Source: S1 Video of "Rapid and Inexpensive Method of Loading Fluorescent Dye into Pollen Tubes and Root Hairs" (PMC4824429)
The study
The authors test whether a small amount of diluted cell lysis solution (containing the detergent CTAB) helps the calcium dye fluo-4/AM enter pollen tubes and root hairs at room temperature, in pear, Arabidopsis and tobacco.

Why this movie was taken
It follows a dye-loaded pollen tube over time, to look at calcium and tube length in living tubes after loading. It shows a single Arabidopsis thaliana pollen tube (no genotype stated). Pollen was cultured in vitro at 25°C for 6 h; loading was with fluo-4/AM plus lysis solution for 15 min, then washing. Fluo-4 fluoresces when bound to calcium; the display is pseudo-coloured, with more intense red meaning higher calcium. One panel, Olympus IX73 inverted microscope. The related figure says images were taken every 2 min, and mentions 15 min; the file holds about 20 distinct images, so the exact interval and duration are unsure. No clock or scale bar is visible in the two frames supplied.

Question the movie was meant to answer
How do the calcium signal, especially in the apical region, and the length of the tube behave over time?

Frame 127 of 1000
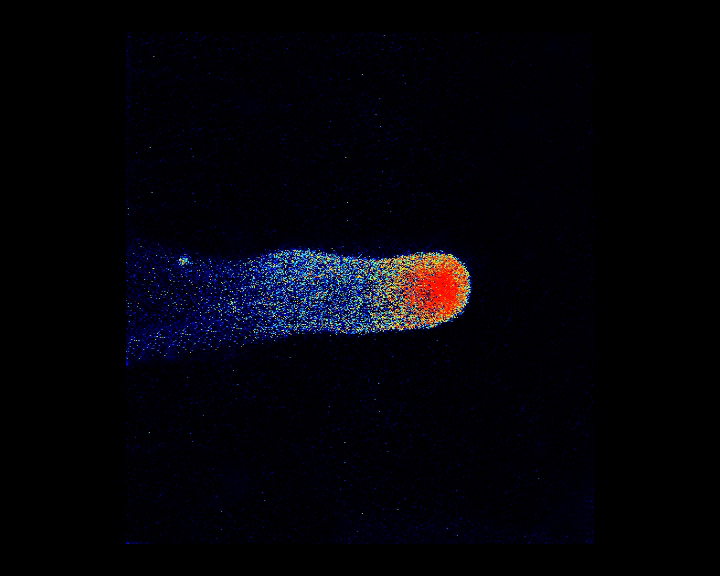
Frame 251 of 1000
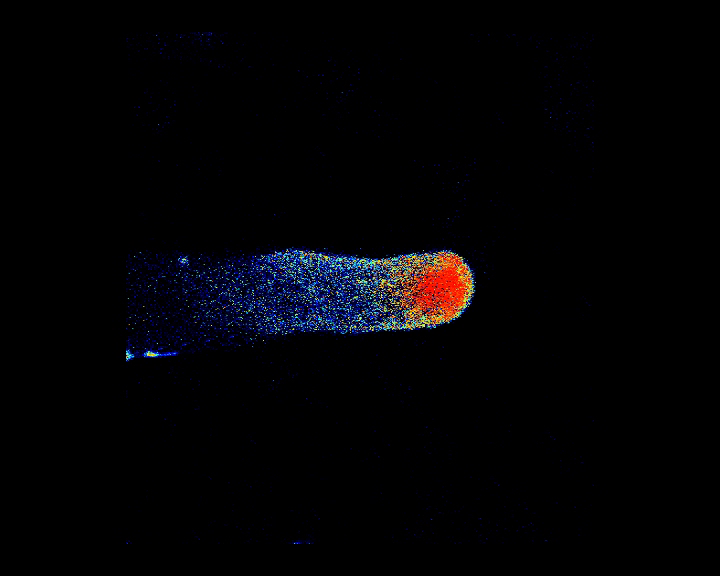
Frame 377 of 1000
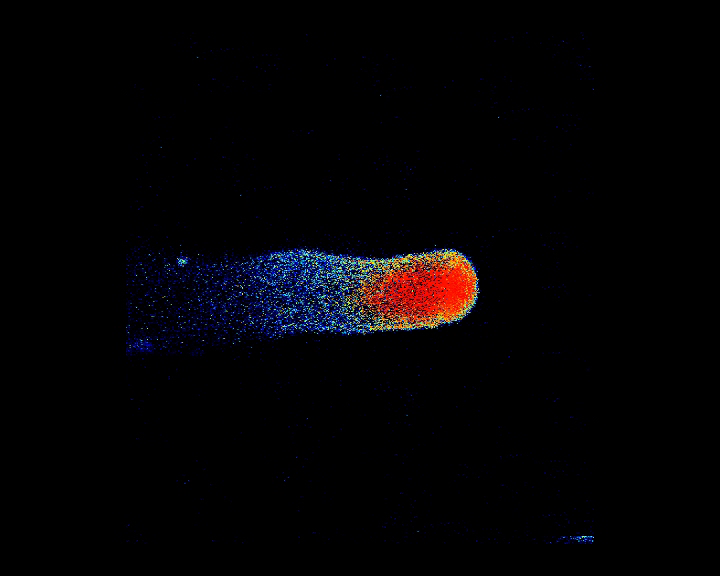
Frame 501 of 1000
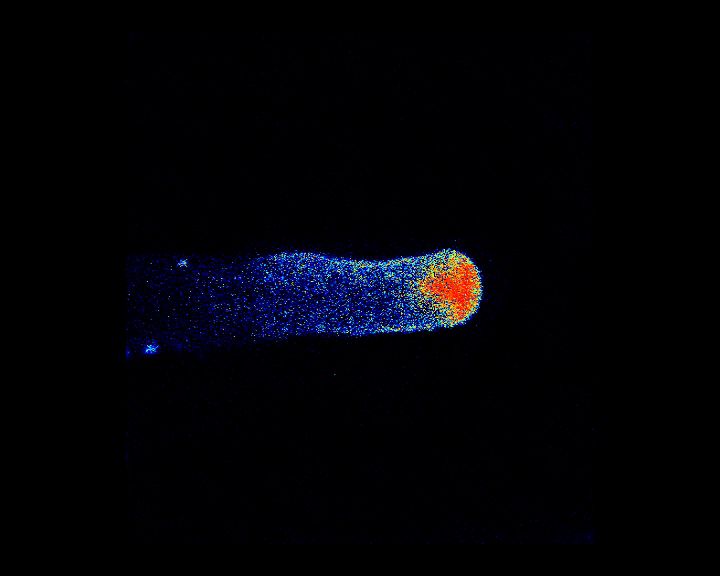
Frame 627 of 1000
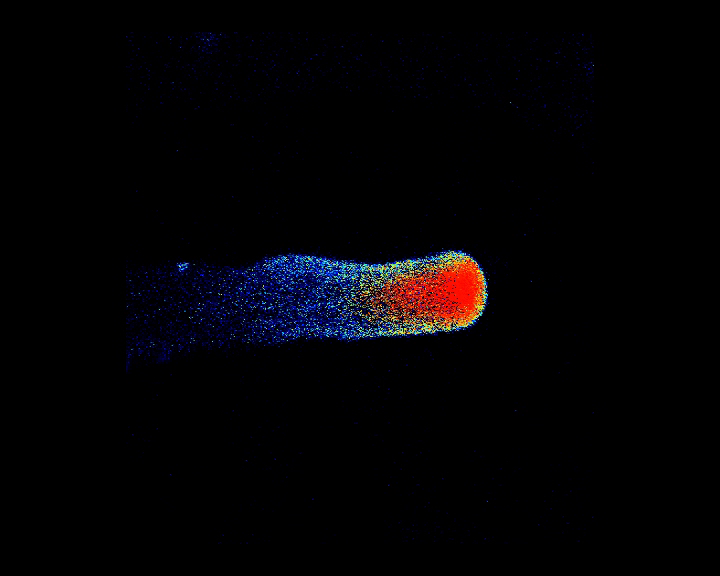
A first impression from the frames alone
The tube's tip growth seems to speed up through the series. Seen: after the 1 to 127 step, which brightness confounds, the dome's advance per image grows from roughly a twentieth of a tube width (251, 377, 501) to a little more (627), nearly a tenth (751) and just over a tenth (877). The bulge, neck and rear spot stay almost in place along the axis. Inference: the tube could be recovering from the detergent and dye load and rebuilding its secretory machinery. A regularly rising series argues against a tube slowly dying of the treatment. The early steps are near the outline's measurement error, and there is one tube without an untreated control.

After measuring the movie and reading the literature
Pollen tube tip speeds up late in series
In the one dye-loaded pollen tube filmed, the tip advanced at a roughly level pace for about ten minutes and then about twice as fast in the last two-minute step, a rise the authors had already plotted and whose cause the movie cannot show.

The cause of the reported speeding-up cannot be tested here: the movie shows one tube, with no rate before loading and no untreated tube filmed the same way. The series is eight still images, each held for about 125 frames, matching the 0 to 14 minute panels of S4 Fig. That gives seven growth steps.

A regular rise from the start is not supported. Against the small spot at the rear, none of 16 measurement settings gives steadily rising steps. The bulge, neck and shank outlines are poor landmarks that jitter by several pixels; with them the sixth step is not clearly fast, and with the bulge it is the second smallest. The first reader also left out the first step, which is fair because it changes with brightness, but this helps the trend look smooth.

A late increase does hold. Raw steps are 5.5, 2.9, 4.3, 4.3, 4.7, 7.0 and 10.2 pixels on a tube 76 pixels wide. Against the rear spot, the last two steps exceed all five earlier ones in 16 of 16 settings, averaging 6.6 and 8.7 pixels; a distance that ignores rotation agrees. Scaling the edge to local brightness does not remove the rise, and the dome's fitted centre moves forward without its radius growing. The final step is the largest of steps two to seven with every reference. Yet picking out the last two steps was done after seeing them; by order alone they would rank highest once in 21 tries.

Recovery from detergent and dye would predict this shape. Lily tubes regain growth minutes after cyanide is washed out, apex first swollen, and this dome also widened before the faster steps. But dye-free Arabidopsis tubes also go from slow to fast, and about a third had a later slow phase. S6 Fig finds no length difference with lysis solution, though it could miss a short pause. Ordinary uneven growth is the simpler account, and remains an inference. Nothing in the movie reports on secretory machinery.

The source paper already plots the finding. S4C Fig shows growth per two minutes, highest at the end, and correlates with my steps at r=0.955. The authors describe fluctuation. The other figures opened show stills or methods.

The printed scale would make this tube about 35 micrometres wide, by general knowledge implausible for Arabidopsis, so absolute speeds are doubtful.

Verdict: a late increase in one tube of one, already in print, cause unknown, low interest.

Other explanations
1. Recovery from detergent, dye and washing (the reader's inference), about 0.25. For: imaging followed loading and washing; lily tubes regain growth within minutes of KCN washout, usually with a first swollen, rounded apex, and this dome widened before the fast steps (radius 39 to 47 px, images 3 to 6). Against: S6 Fig shows no net length deficit at 3 h and 4 h, though an endpoint can hide a short pause and its 2 h culture protocol differs from that of this tube. No rate before loading and no matched control. Rebuilding of secretory machinery: nothing in the movie reports on it.
2. Drift, tilt or refocus mimicking advance, about 0.15. For: the rear spot shifts by up to 8 px vertically between images 6 and 8, and bulge, neck and shank references blur step 6. Against: the spot's axial shift in the last two steps is small (about 0.4 and 1.5 px), and the rotation-insensitive distance keeps 6.3 and 8.6 px.
3. Brightness enlarging the outline, about 0.05. For: image 8 has the largest red area. Against: normalised edges agree; step and red area correlate weakly (rho 0.32, p 0.48, n=7), which is too few to exclude a link.
The reader's point that the rise argues against slow death fits this one tube over 14 min only.

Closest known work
Nearest: PMC4824429 (source, opened): S4C plots the same late rise in the same tube. Left as new: nothing in the observation; only the untested recovery idea.
PMC4404733 (passages read): slow then rapid growth in Arabidopsis; in 59 of 66 tubes the first 30 min was slower than the last 30 min, and 21 of 66 had a later short slow phase. Differs: just after germination, GFP tubes on medium with epibrassinolide, no detergent or fluo-4.
PMC5371762 (passages read): lily tubes resume growth minutes after KCN washout, apex first swollen. Differs: species, agent, and the decline was recorded.
PMC5853864 (passages read): steady, arrested and oscillating growth in Arabidopsis; one series oscillated near 49 s, which 2 min sampling would alias.
PMC5694544 (one passage read): 20 min tracking of single Arabidopsis tubes.
PMC5627395 (search listing only): spermine temporarily blocks pear tube growth.

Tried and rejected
First edge tracking failed on noise pixels outside the tube in several images; those numbers were discarded and x>530 was masked. Shank registration hit its search limit for image 1 and jitters by several px along the axis. Bulge and neck positions also jitter and gave negative early steps, so they cannot serve as fixed points; they are reported because they do not support step 6 as fast. Step size against red area or tip brightness: no significant correlation, n=7. Calcium was not quantified because the display is saturated and pseudo-coloured.

